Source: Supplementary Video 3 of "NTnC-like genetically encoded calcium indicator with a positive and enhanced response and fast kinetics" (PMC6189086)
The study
The authors build YTnC, a green calcium sensor made of a troponin C calcium-binding domain inserted in the fluorescent protein EYFP. They test it as purified protein, in cultured cells and neurons, and in the mouse brain, against other sensors.

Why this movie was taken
It is part of the test of YTnC in freely moving mice. An adult C57BL/6 mouse received virus (AAV-CAG-NES-YTnC) in the hippocampus, and a head-mounted nVista miniature microscope images the CA1 field through an implanted lens probe (GLP 1040). Left: YTnC signal in CA1, shown as relative fluorescence change (ΔF/F; green, brighter when calcium rises). Right: synchronized camera view of the O-shaped track, a new context for the mouse, with landmarks around it. Calcium imaging was at 20 Hz; no clock is printed, and about half of the file's 600 frames are repeats, so the time per file frame is unsure. Scale bar (left) 100 µm.

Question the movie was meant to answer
Can calcium activity of CA1 neurons be followed with YTnC in a moving mouse, and how, if at all, does it relate to the mouse's movement on the track?

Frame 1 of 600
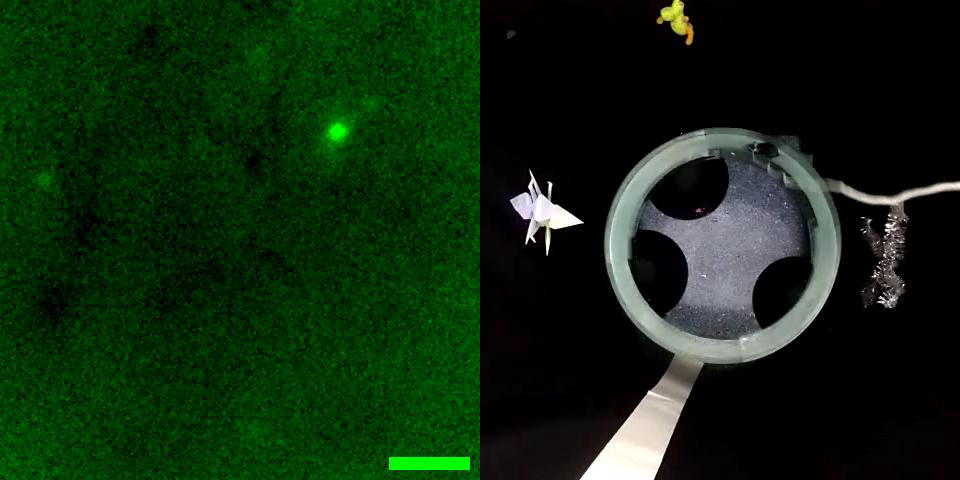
The CA1 field of this mouse's hippocampus is mostly quiet, with one cell in a strong calcium transient. CA1 is a dense sheet of pyramidal neurons and scattered interneurons. When a pyramidal cell fires, especially in a burst, voltage-gated channels and NMDA receptors let calcium into the soma. Pumps and buffers then clear it over a longer time than the spikes last. The nuclear export signal keeps YTnC in the cytosol, where calcium binding to its troponin C domain brightens the EYFP, so the signal reports firing indirectly and with a lag. The CAG promoter is not neuron-specific, so calling the active cells pyramidal is probable rather than shown.

One compact, soma-sized spot stands far above background, with a faint halo that is probably scattered light. Two other cells are weakly raised, one only about 60 µm from the strong cell and one across the field; each is either starting or ending a transient. Because ΔF/F removes resting fluorescence, the dark areas may still hold many silent, labelled neurons.

A dark shape on the track between the toy and the tinsel is probably the black mouse. In other work, CA1 place cells fire at particular locations, and maps form in new surroundings. The test is whether individual transients follow the mouse's movement or position; one frame cannot say.

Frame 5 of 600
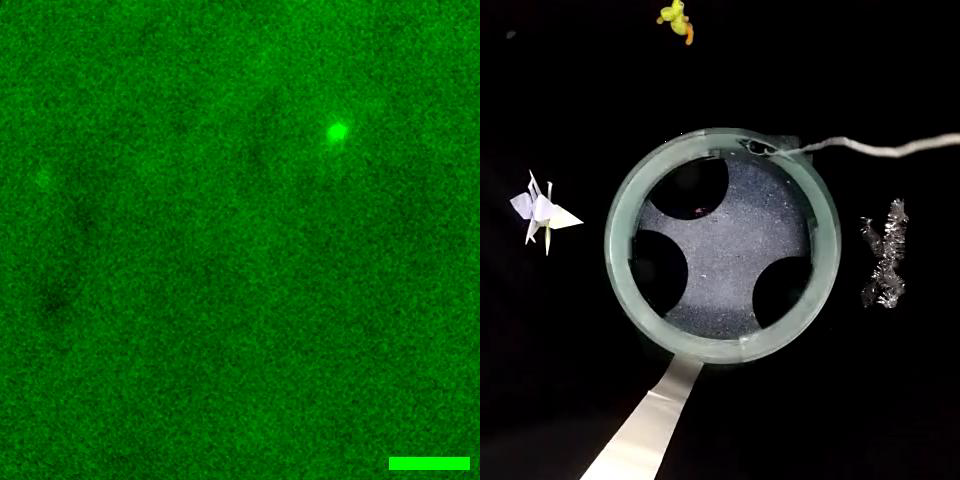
The same CA1 cell keeps its calcium raised while diffuse YTnC signal climbs around it. Its soma stays well above its surroundings at every step, so it is either still firing or still clearing calcium from an earlier burst. Because the background has risen under it, its own excess has probably shrunk, as expected in a slow decay. The weakly raised second cell stays faint, with no clear onset or end of a transient.

The diffuse rise builds steadily across the field, somewhat more in the half containing the active cell, and brings up no new soma. It could be summed calcium in out-of-focus dendrites, axons and cells, since one-photon imaging mixes these together. A small shift of brain against lens, or a blood-flow change, could give the same result.

The mouse stays at nearly the same place on the track, but its cable swings, so its head has probably moved. The sustained transient therefore accompanies little travel, which neither supports nor excludes place tuning.

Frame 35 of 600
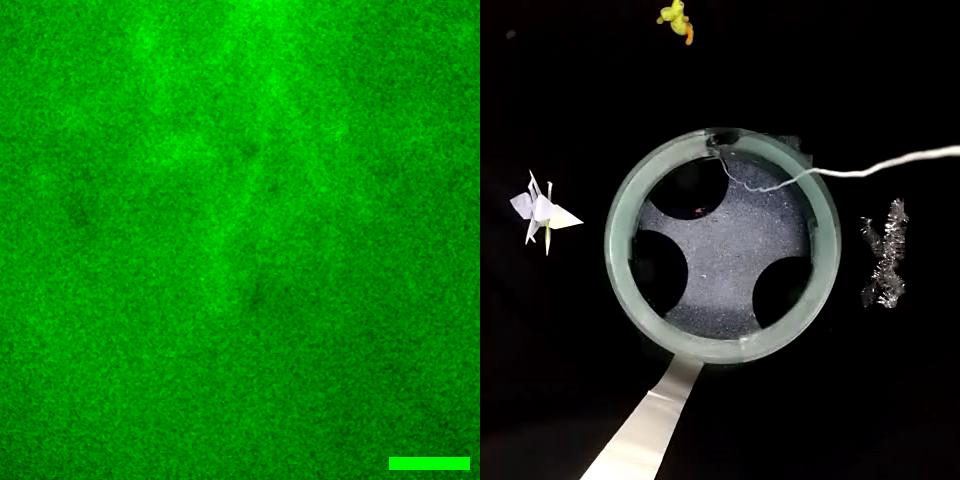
The active CA1 cell finishes its calcium transient. Its soma stays prominent at first, then dims until it barely separates from its surroundings, with no rebound. It has probably stopped its strong firing, letting pumps and exchangers clear cytosolic calcium and YTnC release its bound ions. The uncertain frame timing prevents a decay constant. The weakly raised cell across the field hardly changes, so its calcium stays slightly up, while the one beside the active cell sinks into the background. A compact patch near the toy-side edge gains contrast over the interval, probably a modest somatic rise.

The diffuse signal falls, rises, falls and rises again, ending at its highest, so the earlier build was only part of a fluctuation. Within it, a branching tree that converges on one trunk brightens, spanning some 300 µm. That shape is a blood-vessel tree rather than neurons. Less absorbing blood in it, a focus shift, or calcium in astrocyte endfeet that also express the sensor could each brighten it. Shared neuropil activity may still contribute to the haze between the branches.

Meanwhile the mouse creeps a short way along the track toward the toy. The cell's decay coincides with this shift, but one pass cannot show that the cell was leaving a place field.

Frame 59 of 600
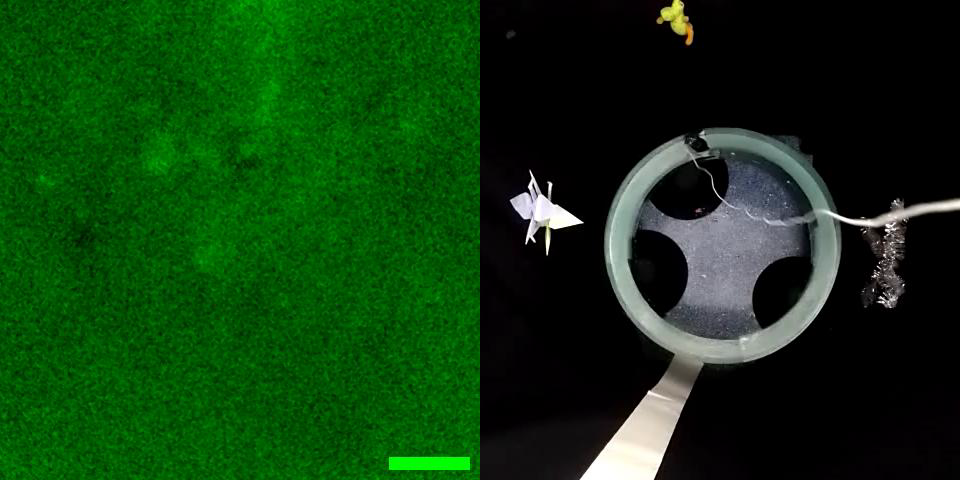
The CA1 field passes through the crest of its diffuse YTnC fluctuation and then falls back, while at least one cell raises its own calcium. The diffuse signal keeps rising at first, then drops across the whole field. The bright vessel tree is strongest around this crest and fades with it. A change in blood content or focus therefore takes part in the haze; calcium clearing from out-of-focus dendrites and axons could add to it. In other work, CA1 vessels dilate after local calcium events, though less often than cortical ones [PMC8160329].

The larger of two neighbouring soma-sized patches roughly doubles its excess over its surroundings as the haze declines, so this is a somatic calcium rise rather than unmasking. The small spot across the field is the weakly raised cell of the start, nearly unchanged and merely easier to see. Another patch lies at the tip of a vessel branch, so its origin is uncertain. None approaches the strength of the first cell's transient, which is now over.

The mouse edges along the track and comes level with the toy. One modest onset during this slow travel adds little evidence of place tuning.

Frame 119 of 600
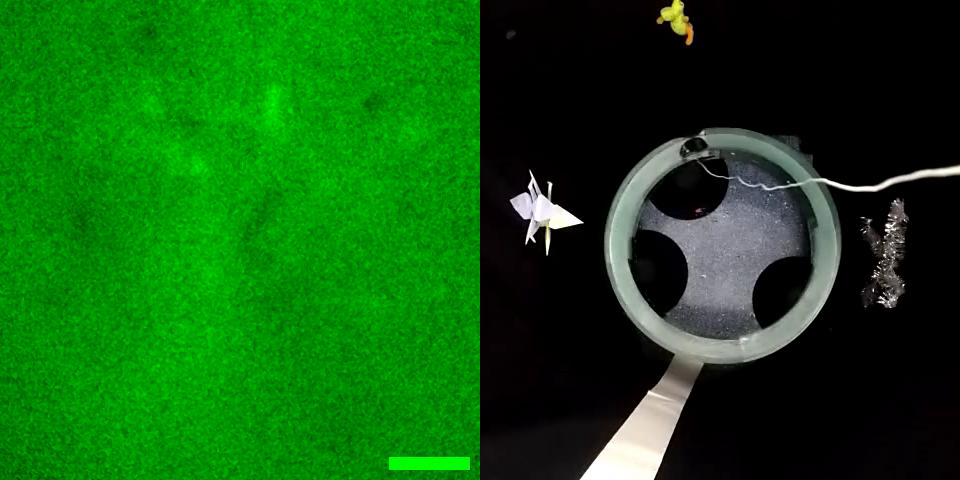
Individual CA1 cells now show calcium transients of their own while the mouse barely travels. One small cell rises soon after the interval begins, stays distinct through both bright and dim phases of the haze, then weakens. Because it holds its place and contrast while the background swings, a burst of firing is likely. A second cell, far from it, jumps up within a few frames and loses half its excess in about 15, so calcium clearance and YTnC release can together be that fast here. The soma-sized patch that rose earlier fades. A patch nearer the centre comes and goes in step with bright-dark pairs beside it, so slight tissue movement explains it better than firing.

Late on, one compact patch strengthens before the mouse sets off, probably another cell beginning to fire; an elongated patch is less certain. The first cell's site has meanwhile become a small dark spot of the same size, as expected if that neuron is now quieter than in the resting image used for ΔF/F.

The haze rises and falls repeatedly while the mouse stays level with the toy and its cable swings. Different cells thus become active without clear travel, so place alone does not explain their timing; head movement or immobility-related firing could contribute.

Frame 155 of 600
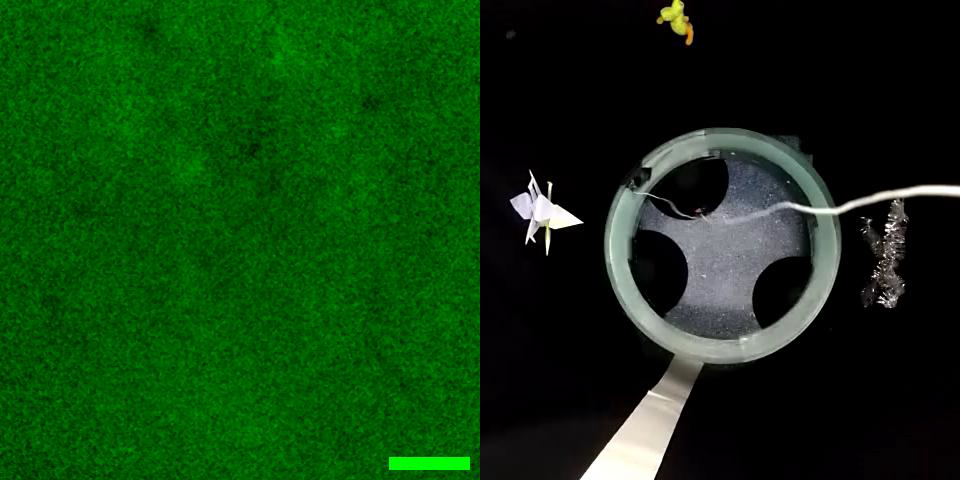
One CA1 cell carries a calcium transient while the mouse walks, then lets it fade as the mouse stops. It is the compact patch that was already rising before the walk. It reaches a plateau during the walk, stays distinct at the haze's brightest, then weakens to a modest trace, so firing followed by calcium clearance is likely. Its early onset means that walking did not start it. The elongated patch vanishes, briefly returns with a different shape, and fades, so it may be a process or vessel edge drifting in and out of focus.

The mouse moves about a tenth of the track, to midway between the toy and the paper bird, then pauses. The haze is high during the walk and drops steeply across the whole field during the pause. In other work CA1 input and firing rise with locomotion, so shared neuropil calcium could contribute. A small dark spot occupies the place of the weakly raised cell that flanked the first cell at the start, so it is probably that neuron, now quieter than the resting image. It holds within a few micrometres, arguing against large sideways motion, but small shifts, focus or blood-flow changes remain possible. The cell's timing could still fit place tuning, but needs repeat visits.

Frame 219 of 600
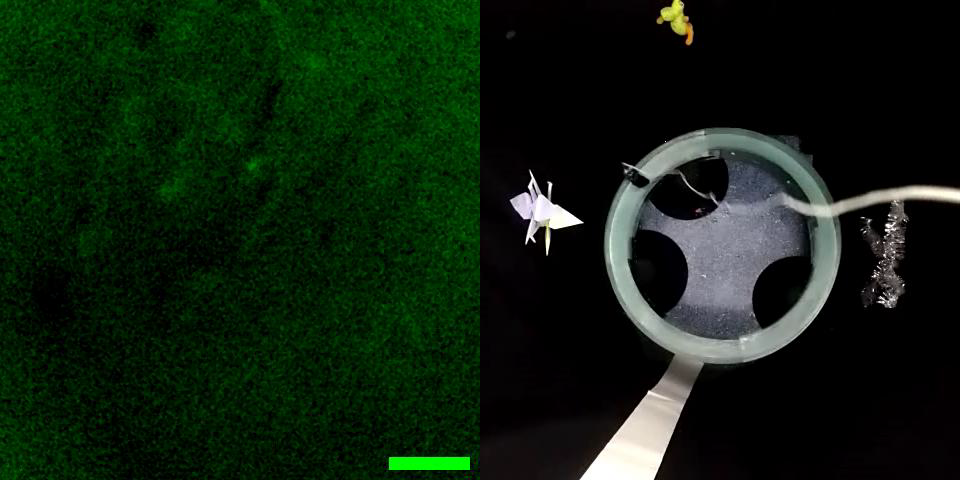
The first CA1 cell fires again while the mouse turns and shifts in place midway between the toy and the bird. Its soma brightens at the same spot and with the same outline as in its opening transient, then fades, at roughly a third of the earlier strength. The mouse was then between the toy and the tinsel, so this cell is not tied to one place by a single field.

A patch about 45 µm from the earlier walking-related cell becomes distinct and holds until now, so a sustained somatic calcium rise in a different cell is likely. Near the end a further compact patch rises quickly, on the toy side of the first cell.

The small bright spot near the centre is less trustworthy: its dark partner switches sides and back, and a spot far across the field switches in the same rhythm. Dividing by a resting image creates such pairs when bright cells slide sideways by only a few micrometres, so slight brain movement against the lens is probable.

The haze peaks, falls, rebounds and falls with little travel, which weakens its link to locomotion. In other work, rodents pause and scan new surroundings; these small turns and reaches over the outer edge could be that, but no cell clearly tracks them.

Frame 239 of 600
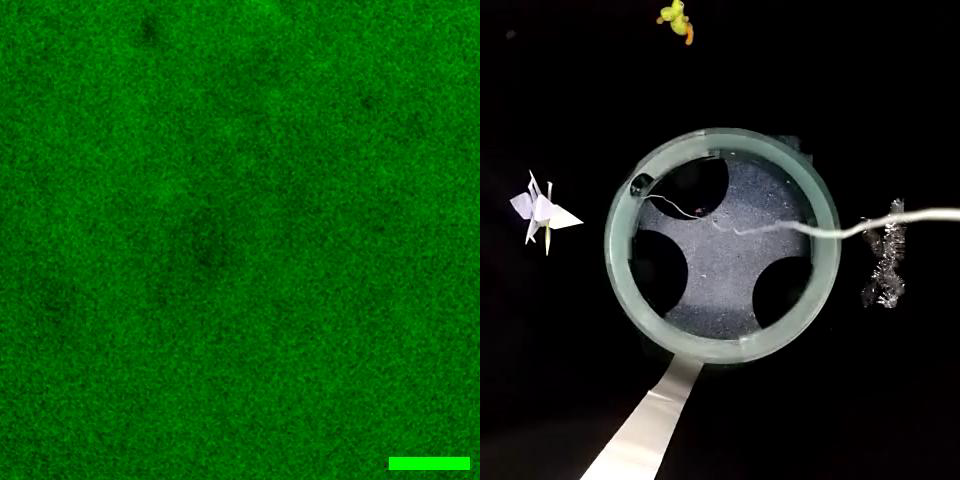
The sustained cell in CA1 lets its calcium fall as the mouse draws back from the track's outer edge. This cell, the patch near the earlier walking-related cell, first brightens slightly above the dim field, then loses about half its excess and remains only as a faint spot. A brief renewal of firing followed by calcium clearance is the likely cause. A second compact patch, on the toy side of the first cell's site, peaks early and fades over the same steps, so two cells are clearing calcium together. The small bright spot near the centre fades earlier, and its dark streak soon vanishes, so brain movement remains its best explanation.

The mouse at first extends over the outer edge toward the paper bird, perhaps to inspect it, then becomes compact on the track with almost no travel. The haze is at its lowest at the end of the reach and rises almost everywhere after the withdrawal begins, despite a slight dip, bringing up no clear new soma. A posture change that shifts focus or blood flow fits at least as well as shared neuropil calcium, and further weakens locomotion as the haze's cause.

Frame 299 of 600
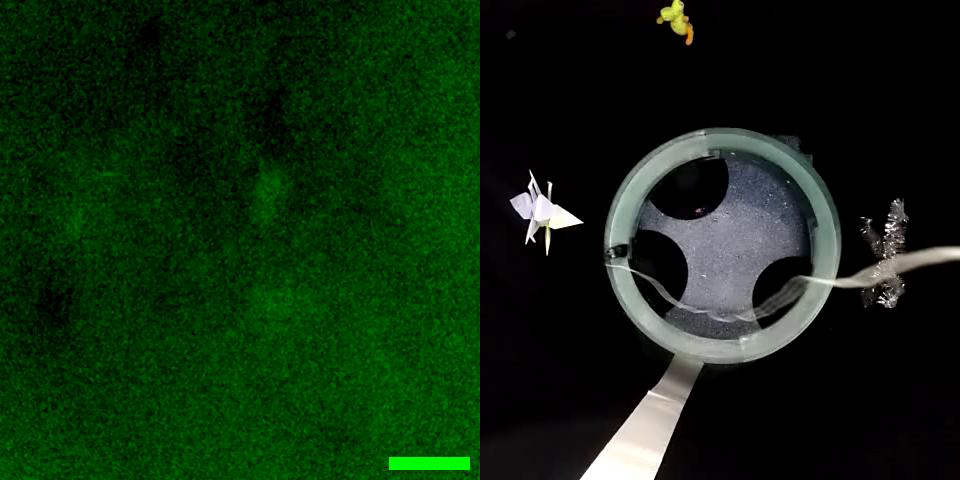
The first CA1 cell fires once more as the mouse sets off past the paper bird, then clears its calcium before the walk ends. Its soma returns at the same spot as the opening transient and lasts only a short part of the walk. It has now fired at two places well apart on the track, and this time at the start of walking.

As it fades, a soma-sized patch on the far side of the field gains signal during the walk and keeps most of it until now, so a second cell has probably raised its calcium. Its apparent jumps and dimming match the switching pair near the centre, so slight tissue movement moves its outline rather than ending its transient. After the mouse stops, a rounder patch emerges beside that central pair. It does not switch with the pair, so it may be a cell. A patch seen only as the haze drops may be unmasked.

The haze builds through the walk, falls steeply at the stop, partly rebounds as the mouse reaches over the outer edge, and falls again as it draws back. This second walk–pause match revives locomotion-related neuropil calcium as a possibility, but the rebound without travel keeps posture, focus or blood flow in play.

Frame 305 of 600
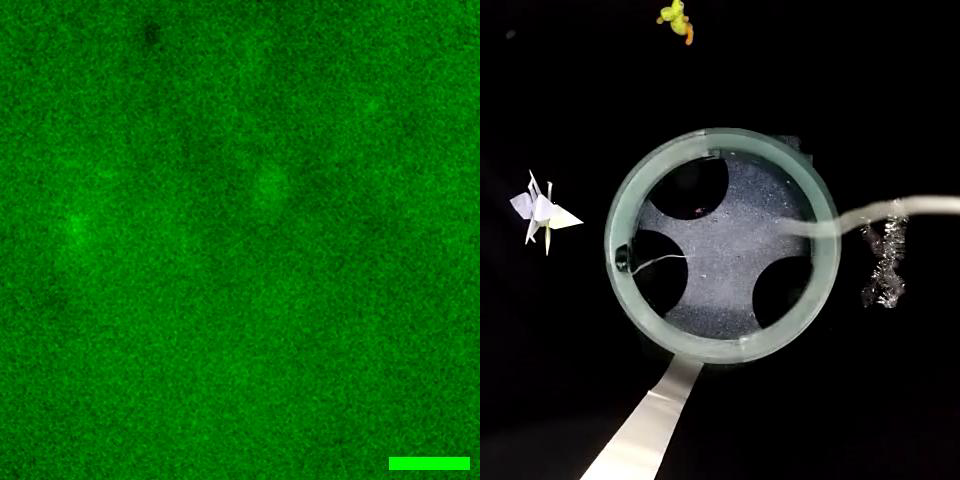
Two CA1 cells hold their calcium up while the mouse settles back and turns to face along the track, before any clear walking. The soma-sized patch far from the field's centre ends as the field's most distinct spot. Its total signal grows only modestly while its outline gathers into one place, so slight renewed firing is possible, but the tissue sliding back after the reach would sharpen it too. The round patch near the centre also stays up as its surroundings brighten, which supports a cell of its own beside the switching pair. A faint compact spot appears where the weak cell beside the first cell lay at the start, so that neuron is probably becoming active again. These rises during a small withdrawal weaken a simple link to walking, but leave place or posture tuning open.

The haze climbs steadily across nearly the whole field, as it did after the earlier withdrawal from the edge. A broad dark area near the active patch also fills in. Tissue settling back toward its resting focus would explain these changes together; shared neuropil calcium could add to them.

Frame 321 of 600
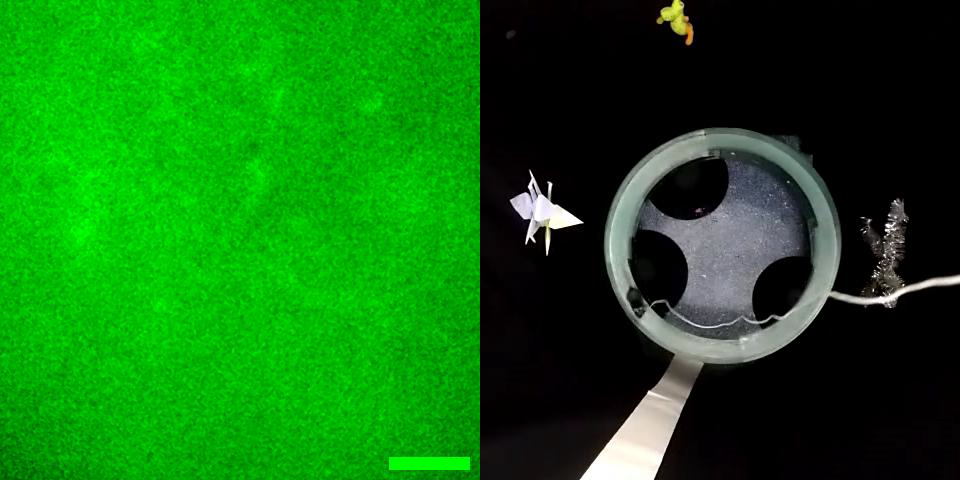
CA1 carries several modest somatic calcium rises as the mouse goes from turning to walking. The cell beside the first cell's site, already faint, holds its place and becomes clearer during the walk, so its own calcium probably rises. A cell near the toy-side edge climbs from below its surroundings to slightly above them as the walk gets under way, probably a second onset. The cell far from the field's centre and the round patch near the centre stay raised, losing some contrast against the bright haze. Continued firing with slow calcium clearance could explain their persistence.

The haze starts climbing before the mouse leaves the paper bird, pauses, then jumps again as it walks toward the white strip and is still rising. This is a third pairing of high haze with walking, but the early start means travel cannot be its only cause. Arousal or head movement before walking could contribute; the cable is already swinging. The switching pair near the centre still flickers beside a dark line, so slight tissue movement remains likely there.

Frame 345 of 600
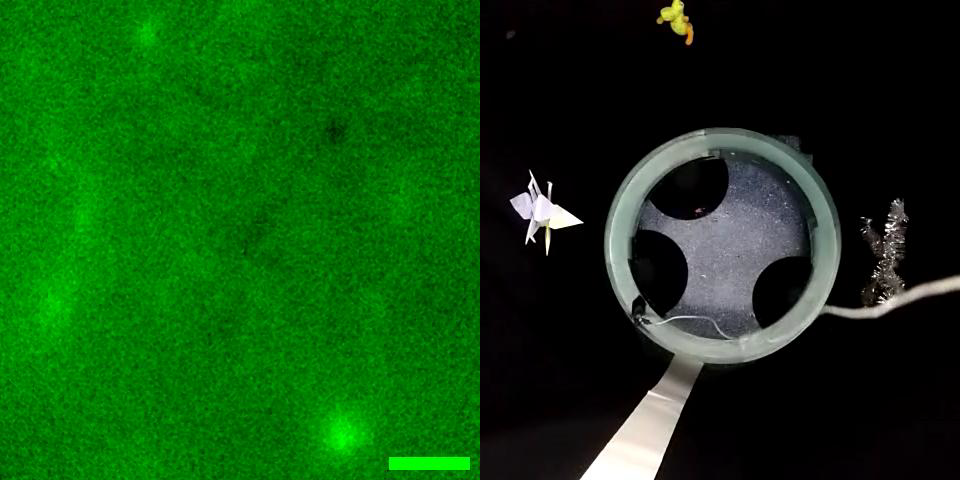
Three CA1 cells raise their calcium almost together just after the mouse stops between the paper bird and the white strip. The strongest lies near the field's edge beside the scale bar. It is unseen at the haze's peak, then emerges, brightens as its surroundings darken, and stays strong, the largest transient since the first cell's. The toy-side cell, faintly raised during the walk, brightens sharply within the same few frames and holds. A third soma also appears, about 110 µm from the cell far from the centre and clearly separate from it. These are true calcium rises rather than unmasking, so bursts of firing are likely; stopping, place or head movement could each be involved.

The earlier far cell stays raised at first, then begins to fade. The weak cell beside the first cell's site loses contrast. The first cell's own site sinks to a compact dark spot, as expected if that neuron is now quieter than its resting image.

The haze peaks as the walk ends and collapses during the pause, again matching walk then stop. Dark streaks come and go while the resolved cells move only a few micrometres. Slight tissue movement or changing blood content in vessels could cause them.

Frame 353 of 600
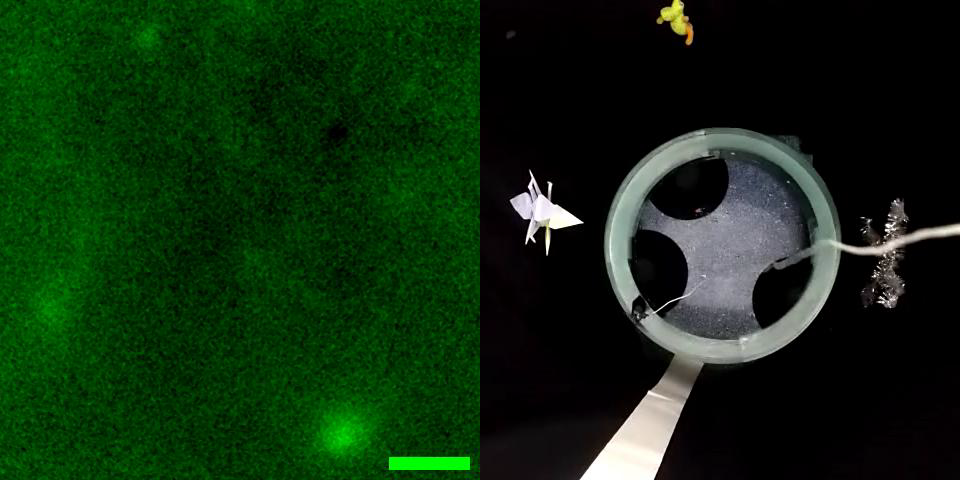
The strongly active CA1 cell beside the scale bar holds its calcium up while the mouse stays paused. Its soma dims only slightly as the haze around it falls steadily, so its own excess over background is nearly unchanged. Either it keeps firing, or its calcium is only beginning to clear. An earlier cell in this field lost half its excess in about 15 frames, so slow sensor release alone is an unlikely cause of a plateau that already lasts longer. Because its signal parts ways with the field's, the two probably have different sources.

The toy-side cell is still distinct but weakening, as calcium clearance begins to overtake influx. The third cell of this group also keeps its excess while its brightness falls with the haze. The earlier far cell, now an elongated streak above it, fades away. The first cell's site stays a compact dark spot. No new soma clearly emerges.

The mouse hardly leaves its place between the paper bird and the white strip, yet its cable swings widely, so a small head turn is possible. The haze keeps falling throughout, so cable motion alone does not raise it. The sustained transient fits a response to this place or to stopping, but one pause cannot separate them.

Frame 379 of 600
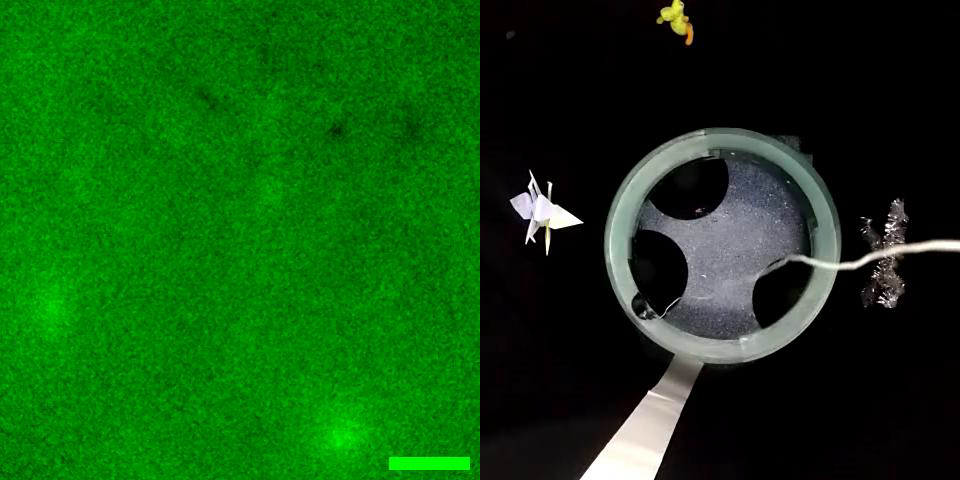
The strongly active CA1 cell beside the scale bar outlasts the haze's trough and then begins to lose its excess, so its firing has probably eased and calcium clearance is overtaking influx. Its soma stays bright while the haze falls to near black, but has lost over a third of its excess by the time the haze returns. Because the soma does not rise with its surroundings, a slow decay beneath the haze is likely.

The cell that emerged with it on the far side of the field does not follow this decay. It keeps a modest excess, looking weaker only at the trough, where the display floor hides part of it. Different courses in two cells argue against a field-wide cause, and continued firing in the second is likely. The toy-side cell fades out before the haze returns, consistent with its transient ending. Two compact dark spots become clear, one at the first cell's site and one where a patch was weakly bright earlier, so both are probably quiet neurons.

The mouse shifts posture and its cable swings, but it hardly travels. The haze nevertheless jumps across the whole field within about five frames at the end, so walking is not required. Arousal-linked neuropil calcium, blood flow or focus could contribute.

